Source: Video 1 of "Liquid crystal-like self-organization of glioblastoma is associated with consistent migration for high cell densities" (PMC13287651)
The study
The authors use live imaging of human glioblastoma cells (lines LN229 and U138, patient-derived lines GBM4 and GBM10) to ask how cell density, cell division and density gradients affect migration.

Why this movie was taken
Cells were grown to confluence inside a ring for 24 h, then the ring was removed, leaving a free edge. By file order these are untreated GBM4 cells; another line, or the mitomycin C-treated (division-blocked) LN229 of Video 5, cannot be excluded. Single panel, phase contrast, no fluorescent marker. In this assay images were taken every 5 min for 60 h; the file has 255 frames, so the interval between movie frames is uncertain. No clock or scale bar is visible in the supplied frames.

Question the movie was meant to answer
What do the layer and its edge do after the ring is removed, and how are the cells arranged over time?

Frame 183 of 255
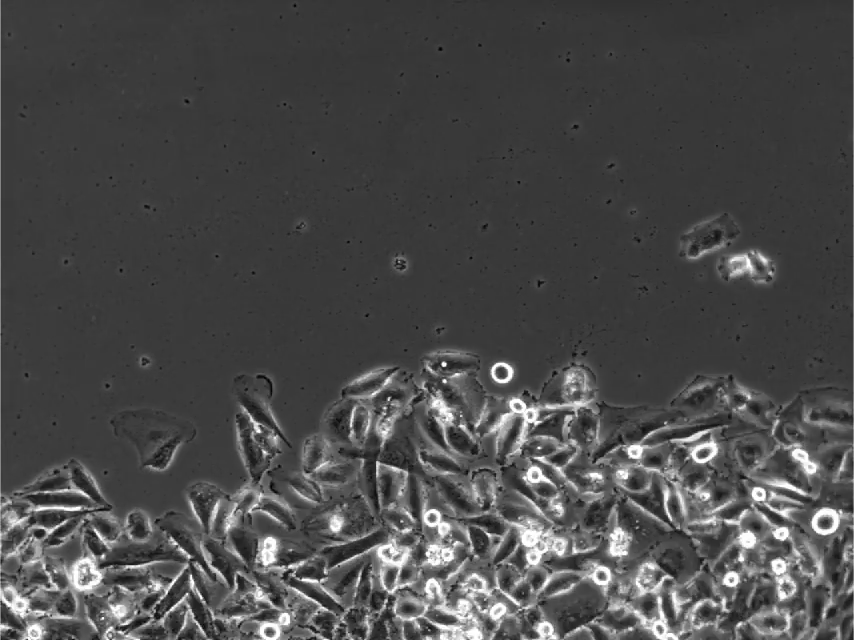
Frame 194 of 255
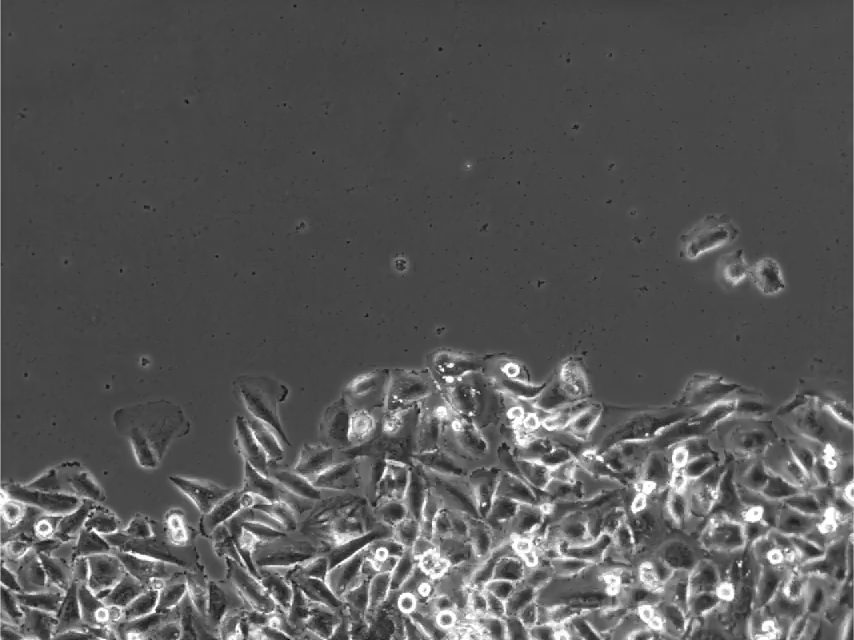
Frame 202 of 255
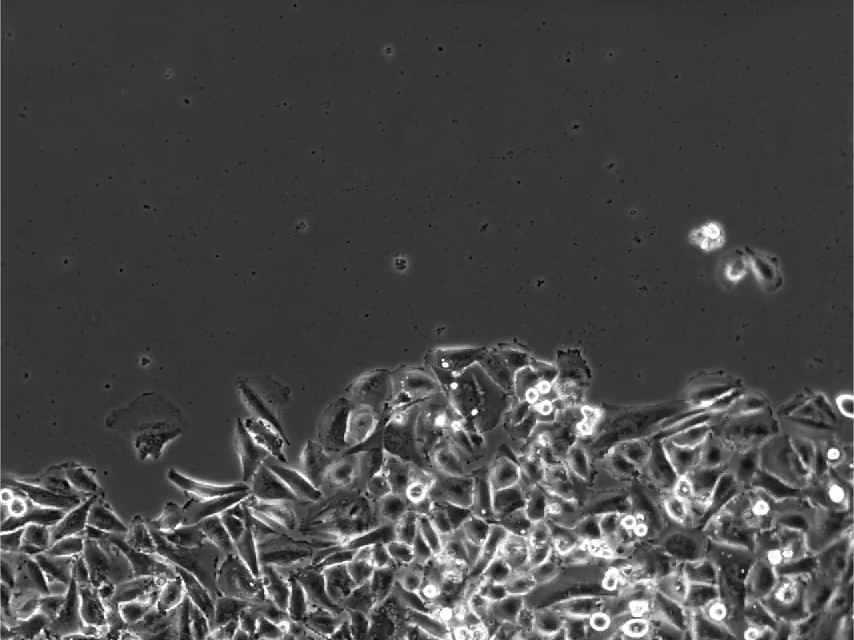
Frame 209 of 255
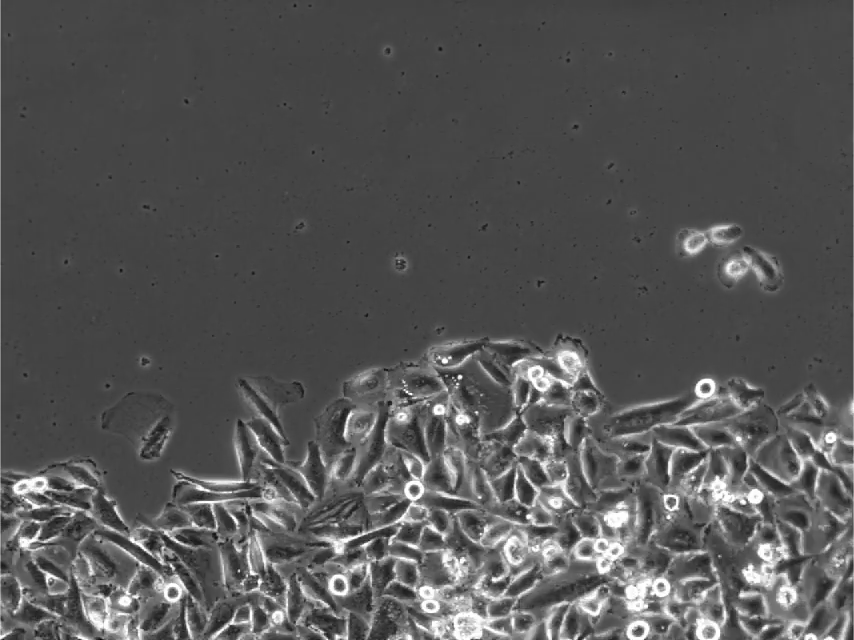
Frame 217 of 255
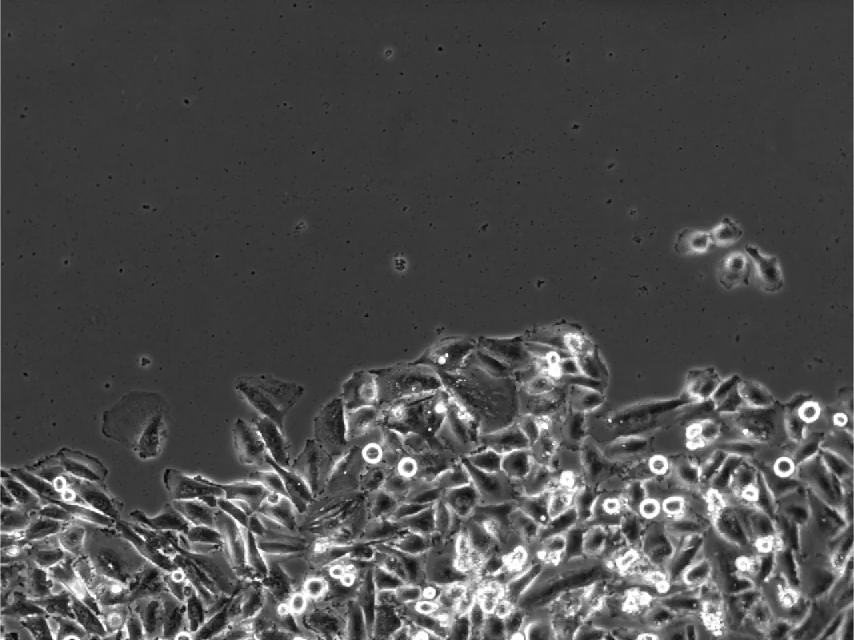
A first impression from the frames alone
A granular body stays at the finger tip and may be the former leader carried along. After collapse the leader re-spreads as an unusually granular cell (183-196). Granular or blebbed material remains near the outermost position at 202, 217, 225-226, 233, 240-247 and 253. If this is one object, the original leader survives in poor condition at the tip while neighbours do the moving, either passively carried or still acting as a leader. Identity across the sampled frames is inferred and not tracked, and the body could be a different dead cell.

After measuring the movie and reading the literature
Collapsed leader may be carried near finger tip
In one finger in one movie, the leading brain tumour cell collapses and a grainy body, probably the same cell, stays near the finger's tip while other cells' ruffled edges are usually ahead of it; whether it is carried or still pulls was not tested.

The first reader asked whether the leader of the right-hand finger survives as a granular body at its tip. This is 1 event in 1 movie, and the tests that would settle it (nuclear label, death marker, force or ablation) cannot be run here.

The leader advances with a large fan and already looks granular at 114-158. At 170-172 it retracts, leaving fibres, and by 176-179 is a granular body. A granular body of about 25-30 px is visible near the tip in all frames to 255. Correlation agreed with my hand-read path in 78 of 81 steps, but the path is mine and the check is of steps. It is weakest where identity matters most: at 204-208 the patch spreads next to a round cell and contracts into a bright disc, and the 208-209 step is missed by 14 px. An automatic tracker failed. One object is likely (about 0.75), not proven.

The body is usually not outermost. At 198-207 a clean lamella lies ahead. In 13 of 13 sampled frames from 210 the segmented tip is beyond the body's centre, by 19.5-38 px including body radius and halo, and in 11 of 13 it lies well to the left. Against this, at 246 the tip is the body itself and at 245-252 it bulges past the side. Some bright material at 246-253 is a neighbour, probably dividing.

Is it carried? A flat follower extended alongside before collapse, so the arc at 178-185 may be the follower's. Over 209-254 the body moved 82 px upward, against 78 and 76 px in two neighbouring patches but 51 px in the third, and sideways motion differed by 16-27 px in the two that matched. Co-movement is approximate; passivity is untested, since an active tip would match too. The finger gained 89.5 px over 209-255 against 1-45.5 px in four other stretches, but only 19 px over 170-209, where debris contaminates the mask, so slowing after collapse is not excluded. Carriage overall: about 0.45.

Of 4 other movies sampled, 0 show a clear repeat; granular bodies occur among edge cells in two and were not counted.

The source text read, Fig. 4 and the supplement's text do not describe this; supplementary images S6-S10 were not opened. The nearest paper opened is a review describing transient front cells, takeover by followers and carried passive cells. What is left as new is one unlabelled case, if identity holds.

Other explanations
1. Identity switch at 200-208: the leader recovers or vanishes and the disc at 208-209 is another rounding or dying cell. For: patch widening, peaks 0.35-0.44, missed 208-209 step, and a round cell merging visually with the patch at 204-206. Against: continuous granular texture, no second granular object seen left behind. About 0.25.
2. Surviving active leader. For: near the fastest part of the edge, ruffles around it at 178-198 could be its own, at 246 it is the tip. Against: from about 200 ruffles lie mostly on clean-looking neighbours and no clear own lamella is seen. About 0.2.
3. The leader recovered as the clean cell at 202-206 and the granular part is its rear or shed material. For: one outline at 198-201 is hard to split. Against: clean cell and granular patch look separate by 203-205. Within the identity uncertainty; not excluded.
4. Imaging artefact. Against: persists about 80 frames, moves with tissue, no duplicate frames. Under 0.03.
The remainder is unresolved.

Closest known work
Nearest opened: PMC5664975 (keyword passages), review of leaders: front positions can be transient, a follower occasionally takes the lead in border cells, ablation of front cells does not stop some groups, and border cells carry passive cells like a sedan chair. Same: dispensable front cells, active cells carrying passive ones. Differs: developmental systems and normal passengers. Left as new, if identity holds: 1 case of a collapsed leader kept near a glioblastoma finger tip.
PMC6110746 (opened by passages), epithelial wound margin: followers mechanically select leaders and new leaders form as fingers grow. Same: leader formation at fingers. Differs: the passages read do not follow a failed leader.
PMC4893160 (search extract only): leader ablation in trunk neural crest shows leaders direct movement. Differs: opposite dependence, in vivo.
PMC5691206 (search extract only): spreading aggregates take up microparticles at the periphery. Same: material at an advancing edge. Differs: inert particles, uptake.
Four searches; limited coverage.

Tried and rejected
Automatic granularity tracking forward from 183 and backward from 255: diverged to 100 px. Drift: 1 of 3 references usable, to 166 only. Tip segmentation at 174-206 includes leader debris and fibres (tip y about 325-343), so those 'behind tip' values are not used. Source keyword search: false null. Searches 32, 33, 35 and 36 found no report of a failed leader carried at a tip. Withdrawn on re-check: that the collapse did not slow the finger (the 170-209 interval is slow and contaminated), and that such cargo is ordinary in this assay (not counted).

